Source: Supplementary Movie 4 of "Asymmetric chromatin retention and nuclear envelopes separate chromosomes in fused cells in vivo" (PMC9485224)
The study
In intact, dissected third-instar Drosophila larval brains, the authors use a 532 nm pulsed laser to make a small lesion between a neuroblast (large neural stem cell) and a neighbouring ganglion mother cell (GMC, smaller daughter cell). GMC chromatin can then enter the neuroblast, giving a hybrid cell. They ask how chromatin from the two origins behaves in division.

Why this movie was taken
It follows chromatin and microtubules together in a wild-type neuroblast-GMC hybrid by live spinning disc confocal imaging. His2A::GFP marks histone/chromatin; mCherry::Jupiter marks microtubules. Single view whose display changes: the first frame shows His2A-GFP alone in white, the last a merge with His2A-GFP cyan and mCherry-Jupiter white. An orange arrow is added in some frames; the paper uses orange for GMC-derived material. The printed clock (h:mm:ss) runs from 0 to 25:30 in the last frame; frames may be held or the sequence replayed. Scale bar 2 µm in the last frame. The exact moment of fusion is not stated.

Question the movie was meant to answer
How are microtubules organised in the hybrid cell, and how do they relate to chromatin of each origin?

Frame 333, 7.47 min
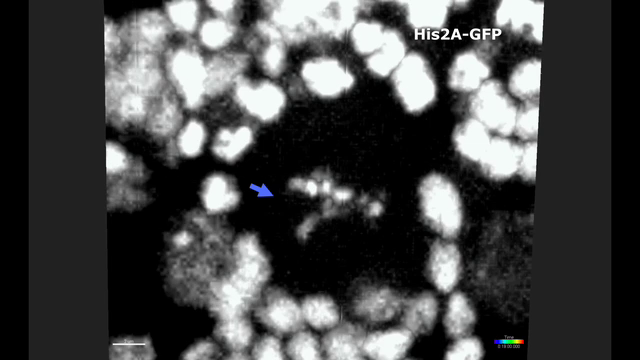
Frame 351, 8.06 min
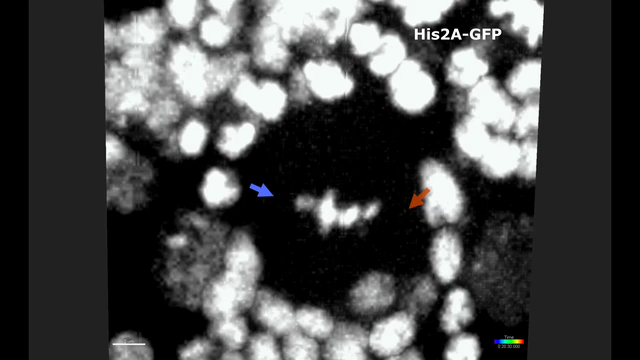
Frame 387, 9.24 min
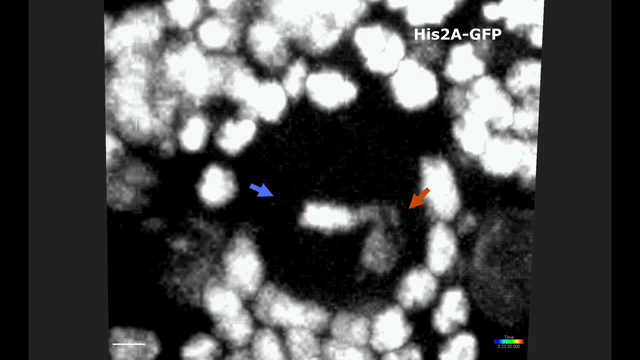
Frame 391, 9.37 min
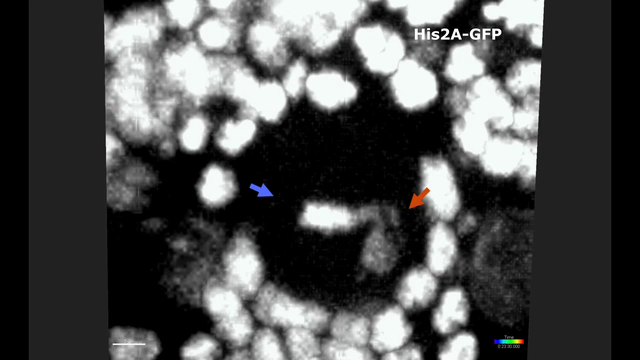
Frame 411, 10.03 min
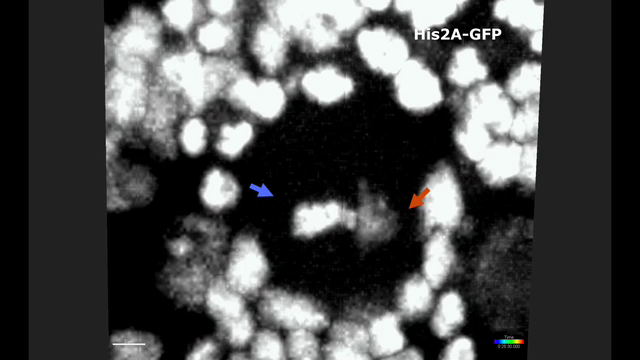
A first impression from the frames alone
GMC chromatin becomes dimmer and looser in mitotic cytoplasm instead of condensing. Seen: the GMC nucleus is clearly brighter than the neuroblast nucleus early on. From about 22:00 it dims, loses its round outline and ends as a broad faint mass beside a dense neuroblast plate. Known: classic fusions with mitotic cells drive interphase chromatin to condense. Inference: the dimming resembles the loss of nuclear haze when the neuroblast envelope opened near 17:00, so the GMC envelope may open at about 22:30-23:30, some six minutes later. That would mean two nuclei in one cytoplasm break down their envelopes independently. Replicating or unreplicated GMC chromatin, laser damage, or chromatin spread in depth are alternatives.

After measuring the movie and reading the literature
Guest chromatin stays dim and poorly condensed
In one fused fly brain cell, chromatin from the small daughter cell slides beside the stem cell's packed chromosomes but stays dim and cloud-like; a reviewer of the paper had already pointed this out, and the movie cannot show whether its nuclear envelope opened later than the stem cell's.

What cannot be tested comes first. These movies have no envelope, import or replication marker, and only rendered views with clipped blacks and saturated whites. Whether the guest nucleus opened its envelope late, and why its chromatin is dim, cannot be settled here.

What is seen, in one cell, is clear. The guest nucleus sits as an oval at the basal edge while the neuroblast chromosomes reach the plate. From 21:30-22:00 it moves up, stretches, and ends as a dim mass beside a saturated plate, with a strand along a second, side spindle. No individual chromosomes can be resolved.

The first wording needs correction. Core brightness falls slowly, from 182 at 17:00 to 122 at 23:30, then rises to about 150. The second rendering of the same cell falls without that recovery, so true loss is possible. The mass does not broaden: half-maximum area goes from 1037 to 777 pixels, although I cut it by hand near the plate late on. Core texture rises somewhat at 22:00-24:00, which fits a real change in the chromatin.

A true envelope opening is visible in the same movie: neuroblast nuclear haze drops about 84% between 15:30 and 17:30. The guest nucleus shows no comparable step and no rise in microtubule signal within it. These tests are weak, so the delay is unsupported rather than excluded.

Movie 15 is this same cell carried into anaphase, at a 17-minute offset (9 of 11 frames exact). Its zero falls where the haze is lost, in conflict with Fig. 2b, which labels the first frame as envelope breakdown. The guest chromatin is still unresolved when the neuroblast chromatids separate, and a trailing mass follows. Movie 3, one further cell, has dim guest chromatin in small clumps.

The best account, untested, is a donor nucleus unprepared for mitosis, with dimming partly due to position and stretching. The paper's survey makes G1/S or S phase common among donors, and the authors accept that some were unreplicated.

The paper has most of this. The cell is in Fig. 2b; a reviewer called its guest chromosomes poorly condensed; the text leaves the intensity difference unexplained; Fig. 2h plots spindle-formation differences, mostly zero, one at six minutes; Fig. 6b shows a guest envelope persisting when the neuroblast's is fragmented. The supplementary image panels, notably Supplementary Fig. 3b-c, remained unopened. All that is left is an explicit delay between two envelope openings, which needs a lamin or import reporter and a replication marker.

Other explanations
1. GMC envelope opens minutes after the neuroblast's, releasing unbound histone. About 22%; it can coexist with an unprepared donor. For: neuroblast opening near 17:00 by haze loss, and Movie 15's clock zero falls there; GMC stays oval to about 22:00 and the side spindle is first visible about 22:30-23:00; texture rises at 22:00-24:00; in 1 other cell GMC lamin persists when the neuroblast envelope is fragmented. Against: no step in brightness, partial recovery in Movie 4, no rise of microtubule signal in the GMC core at 22:30-23:30 (20, 19, 17, then 1.5 by 24:30). That test is weak: early values are contaminated by bright neighbours and the side spindle lies off the core. No envelope or import marker.
2. Chromatin only moves or spreads in depth, with no biological change. About 15% alone; likely contributes to the dimming in any case.
3. Laser damage to the GMC chromatin. About 6%; not testable.
4. Bleaching. About 2%: the plate stays saturated and the saturated image fraction rises from 0.07 to 0.10.

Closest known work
PMC9485224 (source, opened): same cell, same dim and poorly condensed GMC chromatin in Fig. 2b and the review file; separate envelopes in Fig. 6b. What is left: an explicit delay between the two envelope openings, which this movie does not show.
PMC4491702 (opened at selected passages): in embryos fathered by HP1E-null Drosophila males, paternal chromatin fails to condense in step with maternal chromatin. Same: two chromatin sets out of step in one cytoplasm. Different: zygote, inherited paternal defect.
PMC7948514 (not opened, search abstract): ongoing replication forks delay nuclear envelope breakdown in Xenopus extract; a possible mechanism only.
PMC2974731 (not opened, search abstract): premature chromosome condensation versus fragmentation.
Poorly compacted S-phase chromatin after fusion with mitotic cells is recalled textbook knowledge, not tested here.

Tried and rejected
Watershed of the GMC before about 20:00 is contaminated by touching bright nuclei; early areas and sums are not used. Fixed-box reference nuclei drift (left box 125 to 50), so there is no valid bleaching control from them. Histone release into cytoplasm around the GMC could not be tested: the display clips cytoplasm to zero. Microtubule entry into the GMC core came out negative but is weak. Movie 15 as an independent repeat was rejected: 9 of 11 frames from its 3:30 to 8:30 match Movie 4 best at exactly 17:00 offset and the other 2 are one frame off, correlation 0.75-0.84 against about 0.5-0.58 for a wrong time.

